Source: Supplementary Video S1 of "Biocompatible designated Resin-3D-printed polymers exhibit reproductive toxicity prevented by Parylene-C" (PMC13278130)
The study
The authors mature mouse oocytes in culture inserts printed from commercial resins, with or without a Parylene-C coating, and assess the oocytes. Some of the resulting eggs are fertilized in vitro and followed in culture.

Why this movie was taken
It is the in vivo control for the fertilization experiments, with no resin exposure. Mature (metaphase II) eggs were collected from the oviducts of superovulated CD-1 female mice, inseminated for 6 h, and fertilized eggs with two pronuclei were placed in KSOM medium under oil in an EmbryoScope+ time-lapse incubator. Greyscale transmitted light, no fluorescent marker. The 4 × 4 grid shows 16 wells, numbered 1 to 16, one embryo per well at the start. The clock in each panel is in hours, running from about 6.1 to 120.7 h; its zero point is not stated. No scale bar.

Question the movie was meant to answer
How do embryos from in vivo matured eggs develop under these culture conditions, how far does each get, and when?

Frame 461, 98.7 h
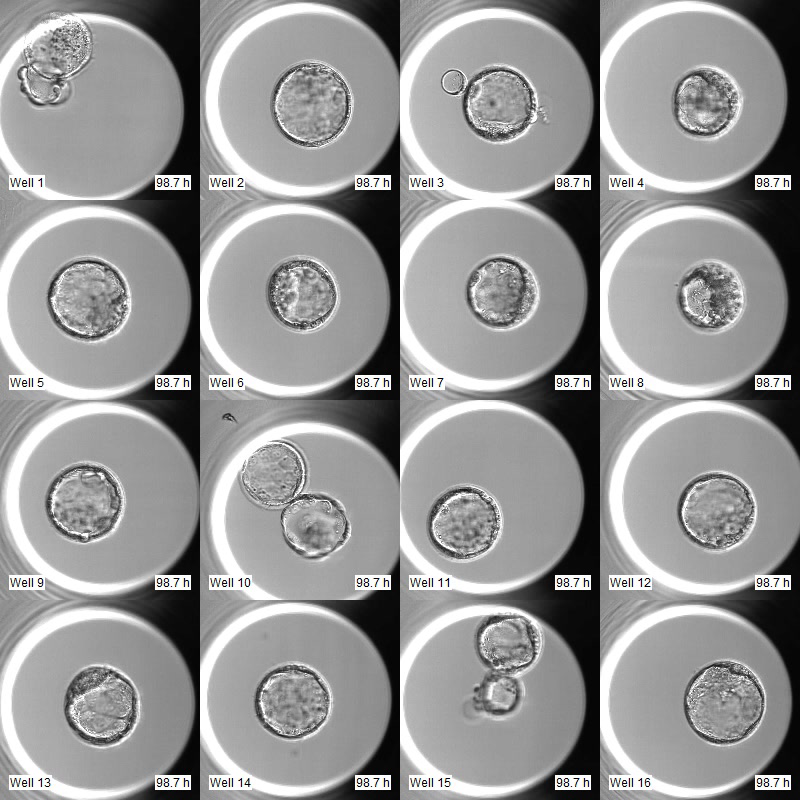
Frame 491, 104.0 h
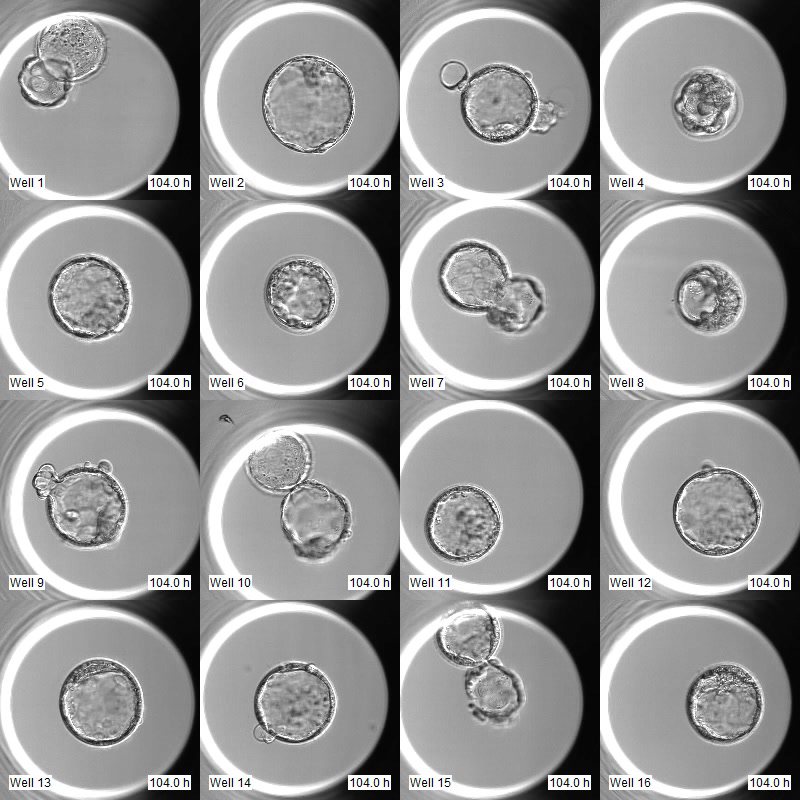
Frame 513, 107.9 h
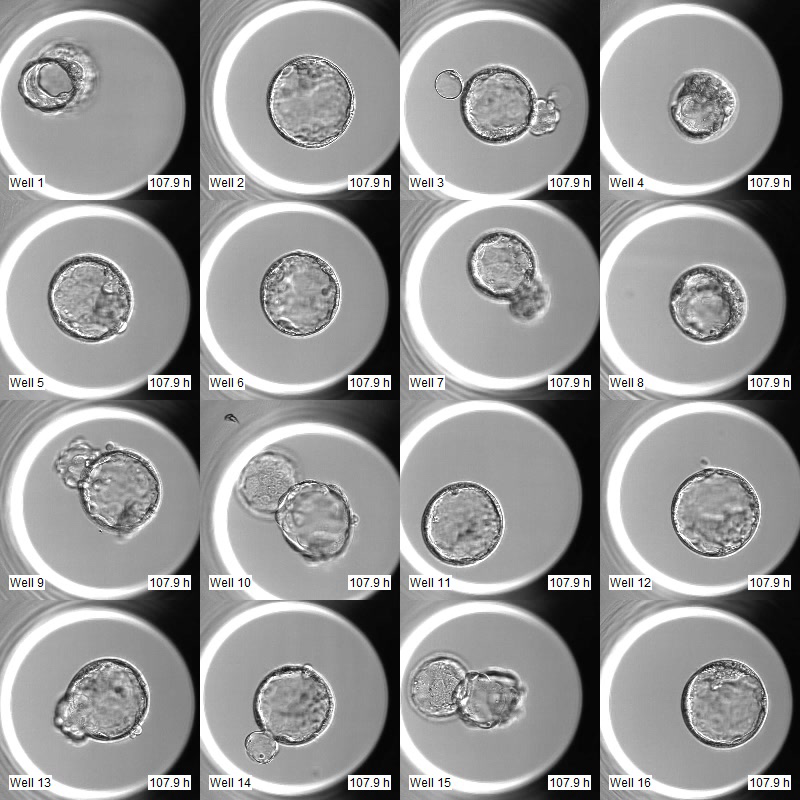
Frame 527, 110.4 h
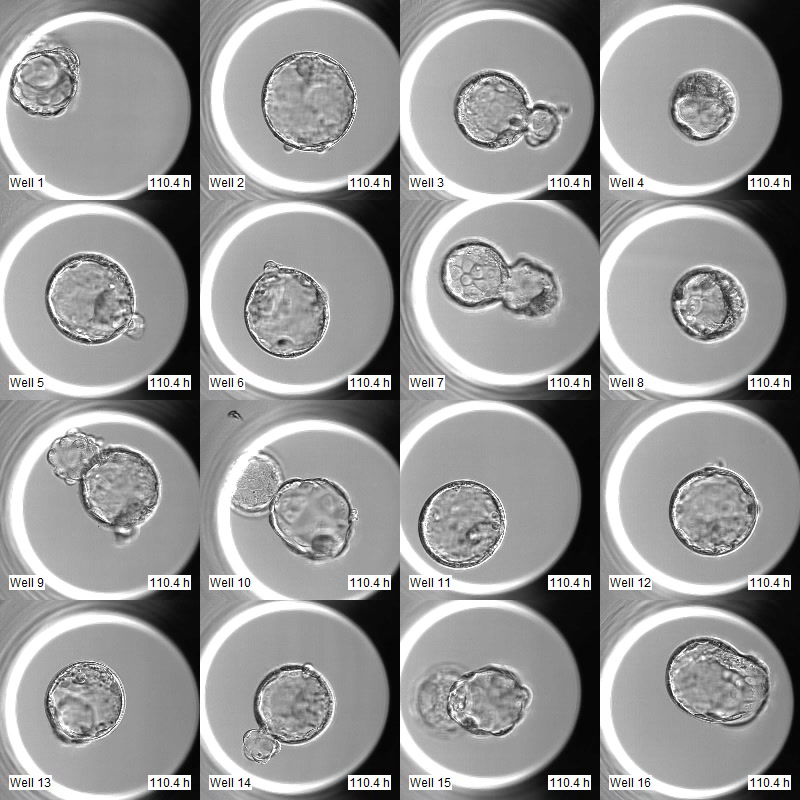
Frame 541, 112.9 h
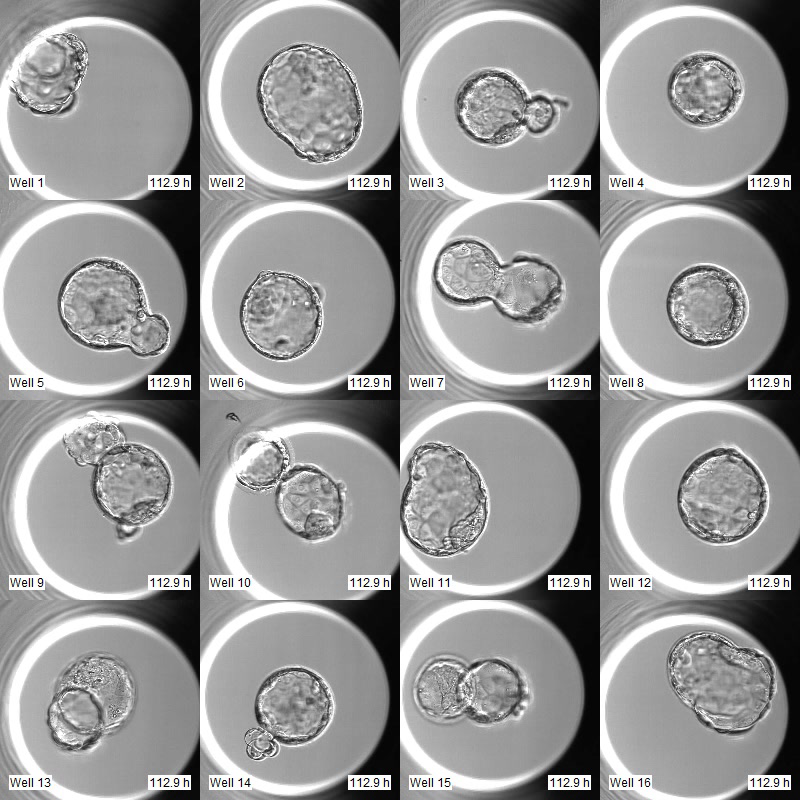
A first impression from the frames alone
Embryos whose dense cluster leaves first remain held, while those whose cluster leaves last escape. Seen: in well 10 a dense cluster sits at the far end of the outer sac by 104 h and is still there at 114.6 h; in well 7 a similar cluster sits at the far end of its outer sac from about 110 h. Both are still held at 120.7 h. In well 6 a dense lobe leads and the embryo is also not free. In wells 8 and 12 the cluster faces the vacated zona. In well 11 a granular cluster stays in the lobe nearest the later empty zona (112.9 to 118.2 h). All three are out. Inference: the clusters are probably inner cell mass, and hatch site relative to it may affect escape, either because thin mural trophectoderm flows out and widens the gap more easily or because the leading pole sets neck width. Only five or six embryos can be read, and lead or trail is confounded with narrow or wide opening and with age.

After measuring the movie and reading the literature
Gap width, not leading end, tracks embryo escape
In one film of 16 mouse embryos, the three whose dense cell clump clearly left the shell first all stayed attached, but so did two of six whose clump came last, and the width of the gap in the shell (which itself went with how late hatching began) sorted the embryos better.

The tests that would settle cause, equal holes at either pole and lineage markers, cannot be run on this film. The test that can be run, reading every well, came out against the rule.

A mouse blastocyst must squeeze out of its zona pellucida. The first reader noticed that embryos whose dense cluster came out first (wells 7, 10, perhaps 6) were still held at the end, while those whose cluster came out last (8, 11, 12) were free. For those six wells this is right. The cluster is probably inner cell mass, but no marker shows it.

Well 2 also fits. Wells 9 and 13 do not: their cluster trails and they never get out. Well 3 keeps its cluster inside and is held. In well 16 the cluster is lateral, already in the emerging lobe, and the embryo escapes. Clear leaders escaped 0 of 3, clear trailers 4 of 6, P=0.17. Leader 6 bulged only about 5 h before filming stopped, while wide-gap escapers needed 3.6 to 8.3 h; without it P=0.43.

Gap width sorts the 15 hatching embryos better. Five of six with a neck at or above 0.55 of zona diameter are free, one of nine below it (P=0.011; P=0.023 without well 11, which the panel crops). The five narrowest are all held, whether the cluster leads (10) or trails (9).

Several results weigh against making gap width the cause. Onset of bulging sorts outcome too (P=0.036) and tracks neck width (rho 0.79): small early blebs give narrow necks, late rupture wide ones. Points were hand-placed, unblinded, unmatched for time, and cut after looking; automatic measurement failed. Well 1 escaped from a neck near 0.44. A broad-necked embryo in Video S2 (well 6) stayed held. Leader and trailer necks do not differ detectably (P=0.26).

Videos S2 and S3 show no escape, and several embryos with a trailing cluster stay held, so the contrast repeats in 0 of 2.

The source paper does not treat hatch site (main Figure 5 unavailable). The nearest work films and stains hatching near and far from the inner cell mass, and some embryos that began near it hatched fully. Small openings give about 3% complete hatching against 73-80% for large ones in cultured embryos. A study of 1,827 CD1 blastocysts states that site does not influence hatching rate.

Verdict: a true description of chosen wells, an unsupported rule, and an already known companion of escape, gap size.

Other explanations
1. Leading pole governs escape by itself (about 5%). For: leaders 0/3 free. Against: trailers 9 and 13 held; leader 6 cut off; lateral well 16 free first among the wide-gap wells; P=0.17, or 0.43 without well 6.
2. Leading pole acts by setting neck width (about 8%). For: leader necks (0.13, 0.51, 0.59) are on average lower than trailers'. Against: P=0.26; leader 6 equals escaper 8; trailer 9 is at 0.34. In mice, laser opening site is reported not to affect complete hatching (Sanmee 2016, only as cited in PMC7015891).
3. Age or onset time alone, without gap width (about 12%). For: later starters escape more (P=0.036). Against: earlier starters had more time to leave and still did not. Inseparable from gap width here.
4. Projection or focus artefact in cluster position (real for wells 1, 13, 14, 15; unlikely for 6, 7, 9, 10, 12, where it persists for hours in one place).

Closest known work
NEAREST: PMC5383253 (opened, passages read): mouse IVF in KSOM, time-lapse plus Oct3/4 and Cdx2. Same: hatching Near or Far from the inner cell mass; mass in the outer sac in 42/59 Near embryos; after collapse the mass may sit opposite the hatch site, as in well 10. Some embryos that began near the mass became U-shaped and hatched fully, against the rule. Differs: endpoint is inner cell mass shape, not escape time.
PMC4682972 (opened, passages): same: small opening means retention, large means escape; differs: passages read do not split escape by cluster position.
PMC7015891 (opened, passages): 1,827 CD1 hatching blastocysts by angle; states site did not influence hatching rate, implantation or birth; cites a mouse laser study with no site effect (not found, not read) and a human study with more complete hatching near the mass.
PMC11839805 (opened, passages): sites opposite the mass resemble non-hatching embryos and do worse, if anything the reverse.
PMC3606362 (opened, passages): opening size over number.
PMC5911372 (opened, passages): gradual or sudden hatching.
LEFT AS NEW: only this film's joint table of cluster position, neck ratio and release time in 15 embryos, with no supported new rule.

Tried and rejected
Automatic neck width from the distance-transform bottleneck gave no separation and was rejected: the mask runs wide of the edge and small outer lobes cap the value (42 px for well 10, whose neck is about 9 px by eye). A looser mask merged with the well rim. Cluster position in wells 1, 14 and 15 was abandoned. Searches for the mouse laser-site study did not find it. Onset time was tested as a rival and could not be separated from neck width.

